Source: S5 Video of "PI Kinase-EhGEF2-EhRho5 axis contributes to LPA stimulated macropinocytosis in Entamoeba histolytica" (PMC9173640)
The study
The authors alter the level or activity of the small GTPase EhRho5 in trophozoites of the parasitic amoeba E. histolytica, and test its part in fluid uptake and cell movement.

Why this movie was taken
It is part of the random migration test. Left panel: trophozoites expressing GFP alone (vector control). Right panel: trophozoites overexpressing GFP-EhRho5. Grey level is GFP fluorescence, live confocal microscopy. Cells sat on a glass-bottom dish for 30–45 min in medium before filming; no added stimulus is mentioned. The outline is the cell boundary found by the Icy Active Contours software; the line is the track of the cell's centroid, coloured by elapsed time; numbers label tracked cells. The full track may be drawn from the first frame on. 1.6 s between frames, about 200 frames, roughly 5 min; the frame number is printed in each panel, and the two panels may not show the same number. Scale bar length is not stated.

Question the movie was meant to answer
How do cell movement and cell shape compare between trophozoites expressing GFP alone and those overexpressing GFP-EhRho5?

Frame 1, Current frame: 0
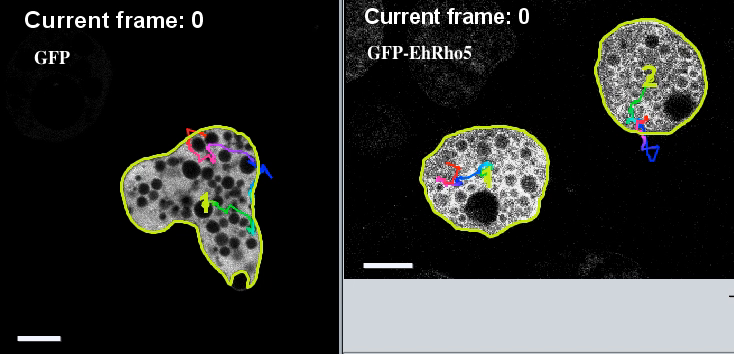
Entamoeba histolytica trophozoites crawl by contracting an actin-myosin cortex, which pressurises the cytoplasm and pushes out broad, often bleb-like pseudopods, while the rear is drawn in; on plain glass, pressure gradients across the cell have been inferred to fill the growing protrusions (PMC11302856). They also take up fluid constantly, so their cytoplasm is packed with endocytic vacuoles. Rho GTPases are switches, active when GTP-bound, that in other cells couple membrane signals to actin assembly and contraction. The experiment asks whether extra EhRho5 alters this machinery when no stimulus is added.

The GFP control is already deformed: its cytosol fills two broad lobes and a third extension that narrows to a notched end. The smooth lobe with a vacuole-poor margin could be an advancing pseudopod and the narrow end a uroid, but one frame cannot show direction, and the notch could instead be an uptake cup. Free GFP fills the cytosol and leaves the vacuoles dark.

Both GFP-EhRho5 cells are compact and nearly round, with no large protrusion, so their cortex is probably under more uniform tension, or they are simply between protrusions. GFP-EhRho5 faintly rims many of their vacuoles, as expected if some of it sits on vacuole membranes, while the rest looks cytoplasmic; the drawn outline would mask a plasma-membrane rim. Each cell also holds one large, very dark compartment without a clear rim, perhaps a big fluid vacuole or the nucleus.

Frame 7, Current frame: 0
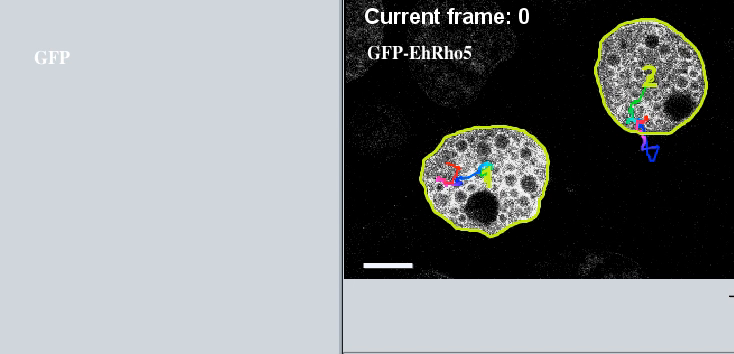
The trophozoites show no biological change here. Both GFP-EhRho5 cells keep the same rounded outline, vacuole pattern and large dark compartment, and their panel still reads frame 0, so no time has passed for them to protrude, contract or take up fluid. The GFP control has not crawled away, rounded up or lost its fluorescence: its panel is simply blank, so nothing can be said about its motility at this moment.

The pre-drawn tracks already give a first comparison. Measured against each panel's own scale bar, the control's path spans about 3.0 bar-lengths, against 1.8 for GFP-EhRho5 cell 2 and 1.2 for cell 1, although the bars may not represent equal lengths. A centroid also shifts whenever a cell changes shape, so any effect of extra EhRho5 on migration has to be judged from how the bodies move and deform over time, not from this starting view.

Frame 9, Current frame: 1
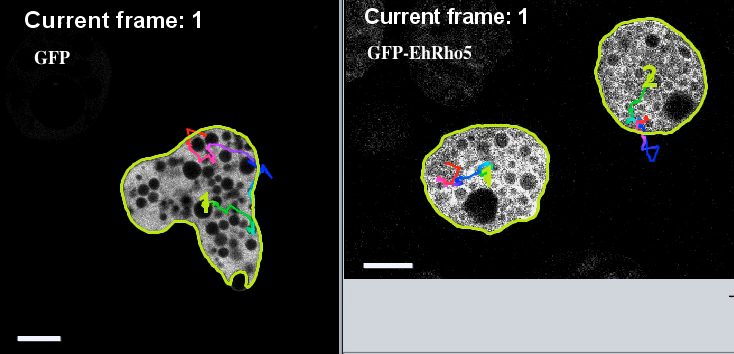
Little has happened biologically, as only about 1.6 s has passed. The GFP trophozoite, visible again, keeps the lobed, three-ended shape of the opening frame, so it has neither rounded up nor committed to one direction. Its smooth side lobe holds a small cluster of vacuoles inside a margin of clear cytosol. A newly inflated bleb would probably be almost vacuole-free, so endoplasm has likely already flowed in behind the front, although this frame does not show whether the lobe is still extending.

At the narrow end, a faint GFP rim seems to continue around the dark notch. I would now favour a vacuole pressed against the membrane, cut off by the outline, over a uroid feature, though a nearly closed uptake cup remains possible.

Both GFP-EhRho5 cells stay rounded and hold their large compartments in place. Cell 1's edge shifts only slightly, too little to call protrusion or retraction.

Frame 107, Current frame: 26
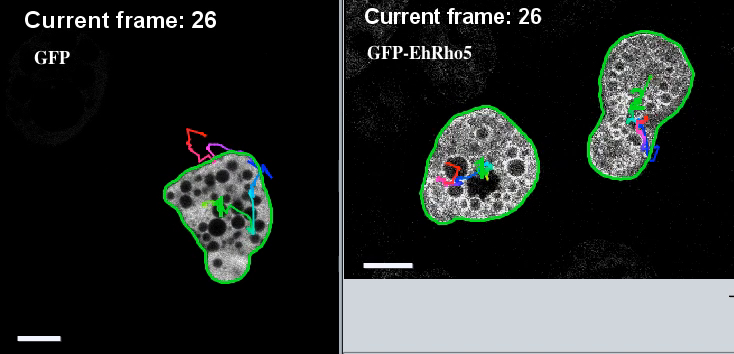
Over these 40 s both strains switch from holding their shape to throwing out blunt protrusions. The GFP cell keeps its lobes for about 19 s, then within about 3 s loses most of its side lobe and much of its narrow end: its section shrinks by 30% and a different set of vacuoles comes into view. Retraction is possible, but a loss this abrupt, with nothing swelling elsewhere in view, suggests that the cell also lifted or tilted so that those lobes left the focal plane. Either way, the side lobe I took for a possible front does not lead the cell. About 15 s later a rounded, nearly vacuole-free dome appears at the narrow end within about 2 s. Clear cytosol filling a smooth dome this fast suggests a bleb: contraction drives fluid out where the membrane loosens from the cortex.

GFP-EhRho5 cell 2 stays round until a small point appears, then within about 6 s pushes a broad lobe through a neck. Vacuoles already occupy the neck and part of the lobe, so endoplasm is following. Its roundness was thus at least partly a pause, and extra EhRho5 does not abolish protrusion. Its large compartment fades beforehand, probably leaving the focal plane.

Cell 1 makes only shallow corners, then a small bulge, and barely moves. Rims remain visible around many of its vacuoles, again hinting at EhRho5 on their membranes.

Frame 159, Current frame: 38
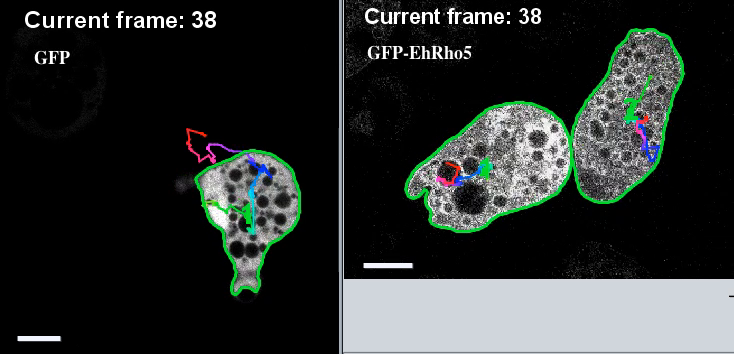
Over these 19 s the control abandons one bleb for another, while both GFP-EhRho5 cells develop a front and rear. In the GFP cell, vacuoles enter the bleb first, but it then narrows into a forked tail, so the dome was not a lasting front. The side corner draws out into a thin, notched process that leaves the tracked outline. Between them a bright, vacuole-free wedge swells within about 6 s, probably a new bleb bounded inwardly by the old cortex.

GFP-EhRho5 cell 2 widens its neck as endoplasm streams into the lobe, ahead of which a clear cap forms. That cap is dimmer than the endoplasm, unlike the control's bright wedge, so GFP-EhRho5 may be partly held on internal membranes. Cell 1 weakens that reading, since its front is bright.

Cell 1 is no longer stationary: it elongates until its broad front touches cell 2. Its opposite end forms a two-pointed notch, probably a retracting uroid, though an uptake cup is possible. Extra EhRho5 therefore does not prevent polarisation.

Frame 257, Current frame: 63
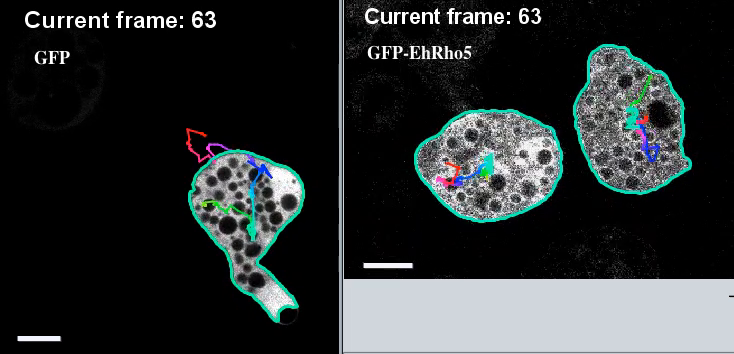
Over these 40 s the GFP control keeps reshaping while its body stays nearly in place, whereas both GFP-EhRho5 cells lose the polarity they had just built. In the control, endoplasm refills the clear wedge, a small cup-tipped nub comes and goes there, and a bright, vacuole-free bleb then swells on the opposite flank within about 5 s. The forked end I called a tail instead lengthens steadily into a bent process, with vacuoles entering its base and clear cytosol at its tip. Its concave tip still cradles a faintly rimmed dark sphere, either a terminal vacuole or an uptake cup not seen to close.

GFP-EhRho5 cell 1 smooths its notch, detaches from cell 2 and draws in its ends, rounding up with little net travel, probably as cortical tension evens out. Cell 2 shortens to an oval, then makes only a small lobe and a point at opposite ends. Its large compartment reappears, supporting the focal-plane explanation.

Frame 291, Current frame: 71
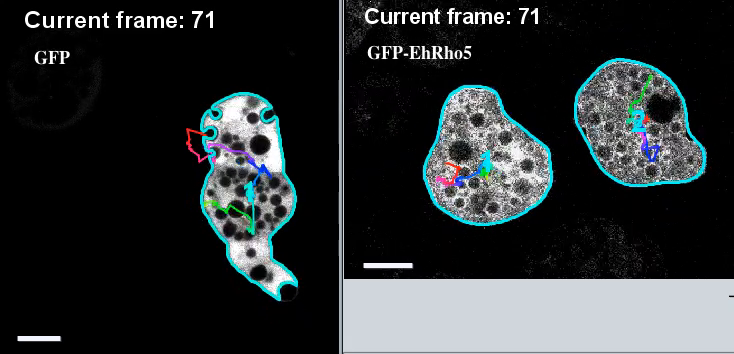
The control trophozoite now commits to a direction, which it had not done before. It holds still for about 5 s, then within about 3 s a lobe bursts from the end opposite the bent process and swells into a broad front. Vacuoles enter the lobe at once, with a clear, GFP-bright band behind them. The band's sharp edge against the vacuole-packed body may mark the old cortex, breached by pressure, now letting mainly cytosol through. Meanwhile the flank bleb is absorbed, and the process's tip is drawn forward after its neck pinches and reopens. The process is therefore now the rear, favouring my original tail reading. Rounded notches along the new front could be vacuoles pressed to the membrane or uptake cups.

Both GFP-EhRho5 cells also protrude: cell 1's narrow nub broadens within seconds, admitting vacuoles, and cell 2's small point becomes a lobe while a second point regresses. Protrusion is intact, but their bodies barely travel and no clear rear forms.

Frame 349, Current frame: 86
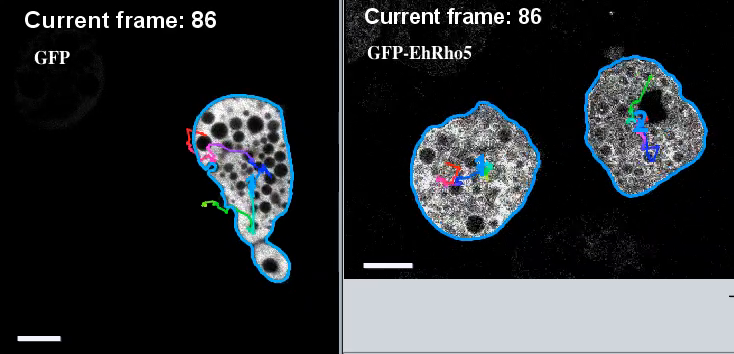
The control consolidates its new front-rear axis instead of launching another bleb. Within about 6 s, vacuoles fill the front lobe and the sharp boundary with the body disappears, as expected if the old cortex is dismantled and endoplasm flows through. The front then stops advancing, while the process pinches into a bulb on a narrow neck and is drawn closer, probably by rear contraction, strengthening the uroid reading. Most front notches resolve into vacuoles inside the outline, so many were vacuoles pressed to the membrane. The dark sphere at the tail tip also appears enclosed now, favouring a terminal vacuole, though a cup that closed unseen remains possible.

GFP-EhRho5 cell 1 cannot sustain a front: a dim, vacuole-poor lobe swells opposite its first within about 3 s, then both sink back as it rounds up. Such competing protrusions would cancel net movement. Its large compartment later leaves view, by refocusing or emptying. Cell 2's lobe flattens while another blunt point forms, and its body scarcely travels.

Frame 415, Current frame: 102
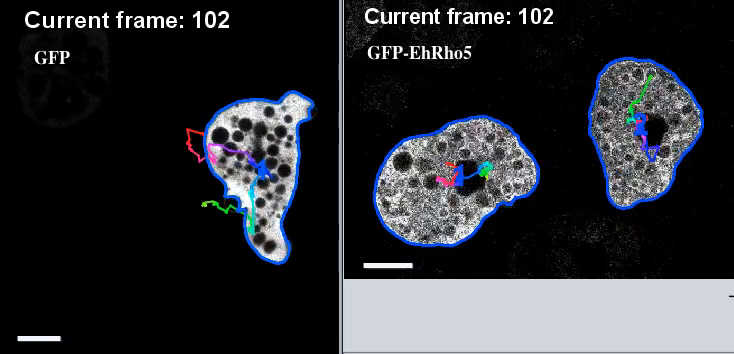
Over these 26 s the control's front-rear axis loosens, while GFP-EhRho5 cell 1 reverses direction. In the control, the narrow tail neck widens within about 10 s and several vacuoles then enter the former bulb. The pinch was therefore reversible, which weakens my uroid reading. A nub grows from the front corner and curls around a dark sphere. This could be a fluid-uptake cup, though closure is not seen, or a vacuole pressed against the membrane. A bright, clear bleb also swells on the concave flank. With these sites competing, the body barely travels.

GFP-EhRho5 cell 1 first pushes out a bright, vacuole-poor lobe that fills with vacuoles. Then, in a single 1.6 s step, a broad, necked lobe appears on the opposite side, already about as bright as the body and holding some vacuoles; one step later its neck has widened and larger vacuoles fill it. Endoplasm therefore came with or right behind the burst, unlike a slowly filling bleb, though the cell's larger section suggests that part of the lobe may have tilted into focus. The first end shrinks and crinkles, probably becoming the rear, and the cell's centre shifts about half a scale bar. Its large compartment reappears at the waist, favouring refocusing over emptying. Cell 2 extends blunt ends on opposite sides, but its body stays nearly in place.

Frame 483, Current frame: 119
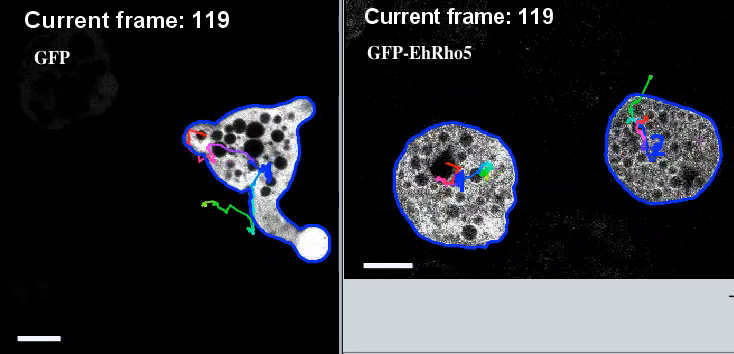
The control turns its supposed tail into a protrusive site. The bulb still holds vacuoles until a blurred bright body appears beside it. Within about 5 s a round, vacuole-free bleb caps the process, probably filled by pressure-driven cytosol through a stalk that first lay outside the focal plane. The stalk has lost its vacuoles, so fixed front and rear labels no longer fit this cell. The flank bleb is absorbed and a new lobe emerges on the same side. The corner nub straightens and loses its cupped tip, but uptake is not resolved.

GFP-EhRho5 cell 1 rounds up instead of following its reversal, leaving a crinkled margin and a brief nub, so my rear assignment was premature. Cell 2 makes its largest excursion so far. A dim disc first appears just beyond one end, then joins the body through a neck one step later, so this bleb, like the control's, entered partly from outside the focal plane. About 3 s later a broad flank lobe bursts out within one 1.6 s step and its large compartment appears inside it, taking the cell nearly two scale bars from its starting point. The bleb and the opposite end are then drawn in as cell 2 rounds up around the lobe. That gives back part of the gain but leaves its body shifted by over half a bar, more than the control's body moves here. The compartment then fades, probably leaving focus.

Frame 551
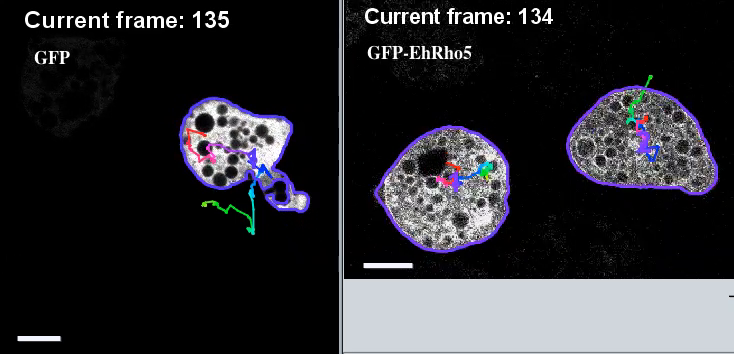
The control again treats its long process as a rear. Within about 3 s, vacuoles fill the stalk and the terminal bleb, so endoplasm streamed in or came back into focus. The process then shortens and its neck pinches, while the small flank lobe on the far side broadens into a vacuole-filled front and the corner nub sinks into the body. After about 8 s of little change, the process's bright cytosolic cap shrinks to a small nub around the crowded vacuoles. Contraction may be squeezing cytosol back through the neck faster than vacuoles can pass, though a focal shift could contribute. The terminal bleb was therefore brief, and the body has moved only slightly.

GFP-EhRho5 cell 2 grows a small nub into a dim, necked, vacuole-poor bleb within about 8 s; over the next 11 s the neck widens and vacuoles fill it. Another blunt lobe forms at the opposite end, so the cell elongates more than it travels. Cell 1 stays rounded, its crinkled margin partly smoothing, and makes only a small point.

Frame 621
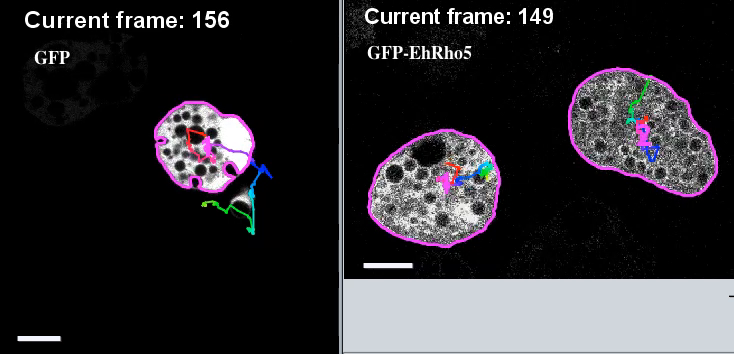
The control trophozoite now moves away from its long process. First the process's small terminal nub refills with clear cytosol within about 5 s, so my "squeezing back" reading described only a temporary collapse. It shrinks again and the process draws close to the body, then leaves view as the far, vacuole-filled edge advances over about 13 s. This is the clearest body shift for some time, consistent with rear retraction. A bright cap around a dark sphere later appears apart from the body, probably the process re-entering focus; a shed fragment is possible.

Beside the old process, the corner lobe loses its vacuoles and swells into a clear bleb, sharply bounded from the endoplasm and still unfilled about 10 s later. It lies opposite the direction of travel, so it is not driving this shift.

GFP-EhRho5 cell 1 raises a short nub over its large compartment, then resorbs it and rounds up within about 13 s. Cell 2 blends its lobes into a smooth elongated body, with little net travel.

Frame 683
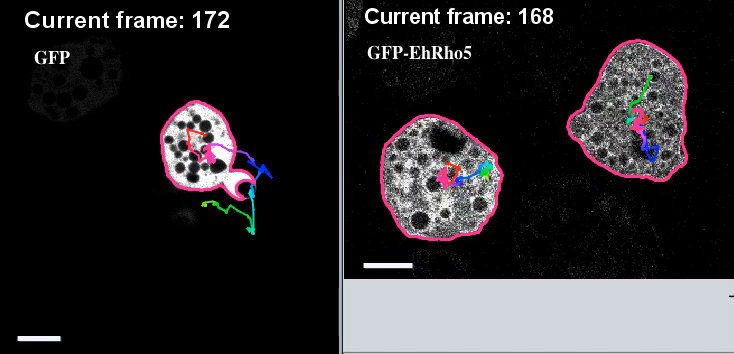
The control trophozoite stops advancing and reabsorbs its clear bleb while its process swells again. The bright cap rejoins the body through a narrow neck within about 10 s, so it was part of the cell, not a shed fragment. Its bulb fills with vacuole-free cytosol over about 8 s as the side bleb shrinks, then narrows by the end. Pressure may be shunting cytosol between the two, though focal shifts could contribute. The side bleb never fills with vacuoles; it is withdrawn, so this one failed as a pseudopod. The dark sphere at the bulb's tip keeps its thin rim throughout, again favouring a vacuole over an open uptake cup.

GFP-EhRho5 cell 2 extends one end into a blunt lobe, then raises a nub on its flank as the opposite end draws in. Vacuoles occupy the lobe, but the body mainly reorients. Its large compartment may be returning to focus. Cell 1 makes only shallow corners and stays rounded, barely shifting.

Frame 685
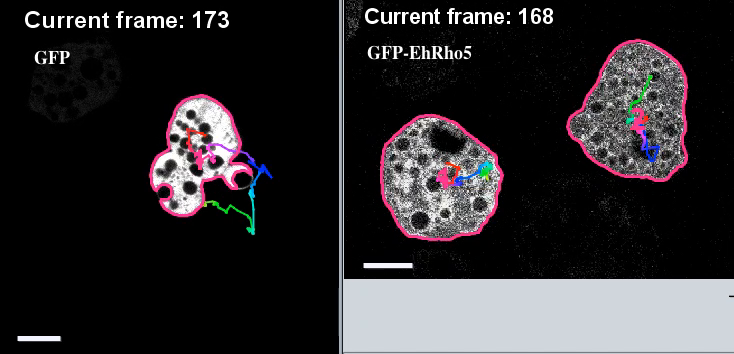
The control trophozoite gains a broad lobe beside its long process in a single 1.6 s step. The lobe already holds several large vacuoles and granular endoplasm, with only its shoulder near the junction clear and GFP-bright, whereas most of this cell's earlier blebs began almost vacuole-free. A pressure-driven burst that carried endoplasm with it is possible, as at the earlier front. However, a faint haze lay just where the lobe's tip now ends, so part of the lobe probably existed outside the focal plane and has tilted or settled into view. The apparent speed may therefore overstate the growth, and the centroid shift is not yet proof of crawling.

The long process persists with its rimmed dark sphere, so the cell has two projections and no clear single front. A similar sphere notches the new lobe's edge, behind a faint rim, again favouring a vacuole against the membrane over an open uptake cup.

Both GFP-EhRho5 cells are unchanged because their panel still reads 168, so this step offers no comparison.

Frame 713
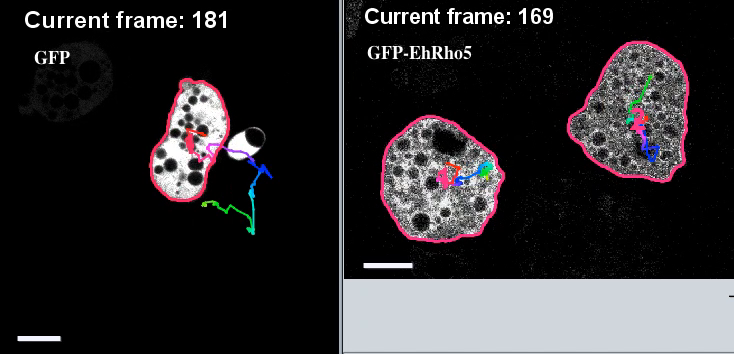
The control trophozoite absorbs its new lobe into a two-part body instead of crawling after it. Over about 8 s the cleft between lobe and body closes and the waist broadens, as expected if cortex between them gives way and endoplasm mixes. The lobe's tip draws back as the opposite end advances, fast at first and then slowly, so the lobe was not a new front. A small dim nub then appears at that advancing end, preceded by faint haze, so it may be entering the focal plane as much as growing.

The process loses its visible neck within about 3 s, then its bulb swells from a thin crescent to a full, vacuole-free cap over about 10 s. A severed fragment could not gain cytosol from the body, so either an out-of-focus stalk feeds it or the bulb is tilting into view. The dark sphere keeps its complete rim, again favouring an enclosed vacuole.

Both GFP-EhRho5 cells barely change, but their panel advances only one frame, so the comparison is uninformative.

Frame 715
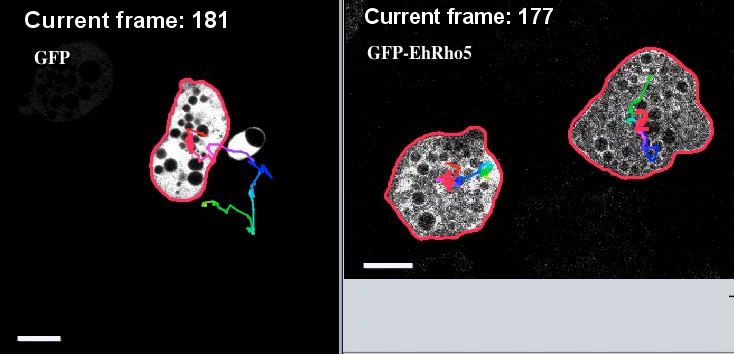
GFP-EhRho5 cells keep remodelling their edges over these 13 s without choosing a direction. Cell 2 pushes a broad, blunt lobe from the flank opposite its earlier nub, while that nub merges into a wide corner of the body. The lobe is dim and largely free of large vacuoles, with vacuoles at its base, so it is probably a young bleb that endoplasm has barely entered. Two opposed bulges make the cell wider more than they carry it anywhere.

Cell 1 loses its small side point to a smooth, bright, vacuole-poor margin, gains a corner on the far side, and raises a short dim nub near where its large compartment lay. That compartment vanishes as the adjacent margin sinks inward. The shadowy cytosol remaining there and its earlier returns favour a focal shift, but the smaller cell section also fits fluid release; no opening is seen.

The control panel stays at frame 181, so it offers no comparison.

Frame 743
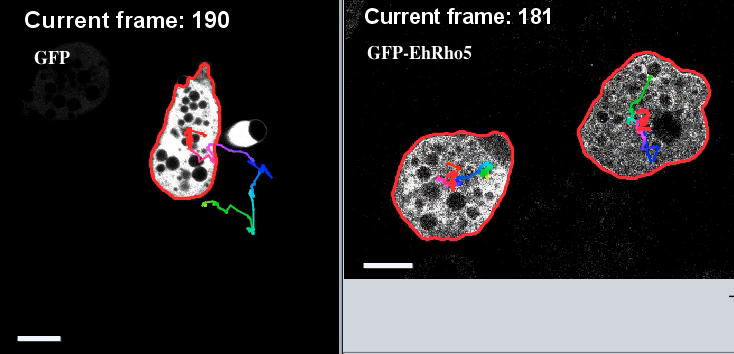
The control trophozoite remodels its upper body without crawling: over about 14 s its waist straightens and it narrows, while the opposite end and vacuole pattern hold. The nub I noted at the advancing end is gone within about 3 s, replaced by a thinly rimmed dark sphere, probably a vacuole at the membrane, though an uptake cup remains possible. Beside it, faint haze persists before a dim, pointed projection sharpens within the last 5 s, so it probably entered the focal plane as much as it grew. The separate-looking bulb loses some cytosol over about 6 s, then lengthens again toward the body. Its blurred, tapering inner edge favours an out-of-focus stalk over severance.

GFP-EhRho5 cells advance only about 6 s before their panel stalls at 181. Cell 1's nub broadens into a dim, shadowed corner, perhaps with its large compartment just below focus, as its opposite corner withdraws. Cell 2 retracts its broad lobe and its large compartment reappears, again supporting refocusing. Neither travels far.

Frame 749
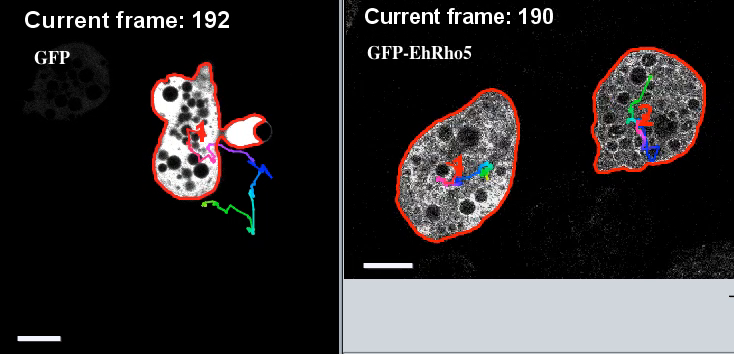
Both strains launch pressure-driven blebs. GFP-EhRho5 cell 1's shadowed corner swells within about 3 s into a dim, vacuole-free, necked bleb with a sharp boundary against the endoplasm. Over the next 11 s the neck disappears and granular endoplasm and vacuoles enter, as expected if the old cortex is dismantled. My guess of an out-of-focus compartment there now looks unlikely; the shadow was probably early bleb cytosol. Its dimness again suggests that some GFP-EhRho5 is held on internal membranes. The opposite end barely withdraws, so cell 1 elongates more than it travels. Cell 2 draws in its flank and forms a small point while its large compartment fades.

In the control, only about 3 s pass. A thin GFP rim first surrounds a dark sphere beside the pointed projection, then a bright lobe appears around a similar sphere, favouring a vacuole over an open uptake cup, though focal shift may exaggerate the growth. The long process rejoins the body through a narrow neck, supporting the hidden stalk over severance.

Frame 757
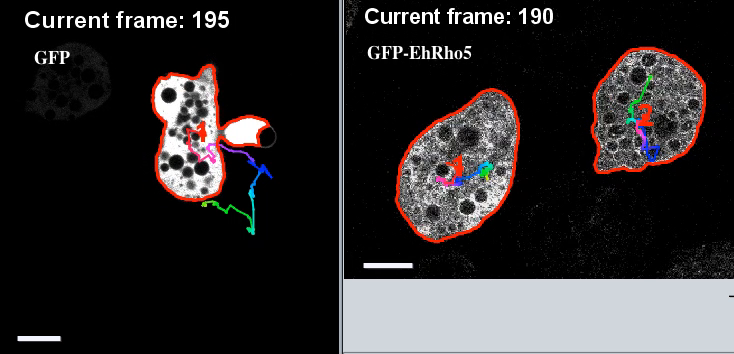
The control trophozoite spends these roughly 5 s holding its new lobe while slightly extending its process, rather than crawling. The lobe stops growing outward: its clear cytosol still surrounds a single large vacuole, and the neighbouring vacuole-crowded endoplasm has not entered. It therefore resembles a recent bleb before endoplasmic filling, although its enclosed vacuole means it was not empty. Its small edge notch largely smooths out, too quickly and with too little detail to identify as fluid uptake.

The process's vacuole-free bulb lengthens slightly, mostly in the last step, carrying its rimmed dark sphere outward. The dim, narrow neck persists, supporting a real but partly out-of-focus connection through which cytosol could flow. The opposite half of the body bulges slightly toward the process side as a small vacuole sharpens there, so refocusing may contribute.

GFP-EhRho5 cells provide no new comparison because their panel remains at 190.

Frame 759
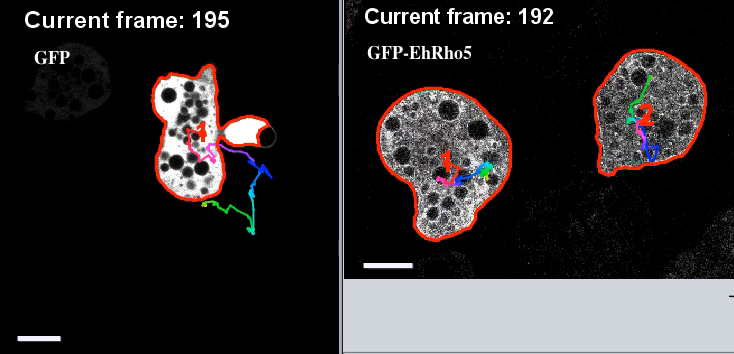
GFP-EhRho5 cell 1 turns its elongated body into a broad front with a narrow opposite end within about 3 s. The flank beside its recently filled bleb swells outward and merges with it, while that bleb's tip draws in slightly, so the protrusive side shifts rather than extending along the old axis. Granular endoplasm and several large vacuoles already occupy the swelling, unlike the vacuole-free bleb that began this episode. Whole endoplasm was therefore probably pushed forward, though a focal shift could exaggerate the speed.

The opposite end narrows sharply on both sides around a cluster of vacuoles, but its tip stays almost where it was. Local contraction probably squeezes contents toward the front, making a possible rear that has not yet followed. The body shifts modestly toward the swelling, so polarisation remains possible with extra EhRho5.

Cell 2 slightly lengthens its small point and otherwise holds its shape. The control panel remains at 195, so it offers no comparison.

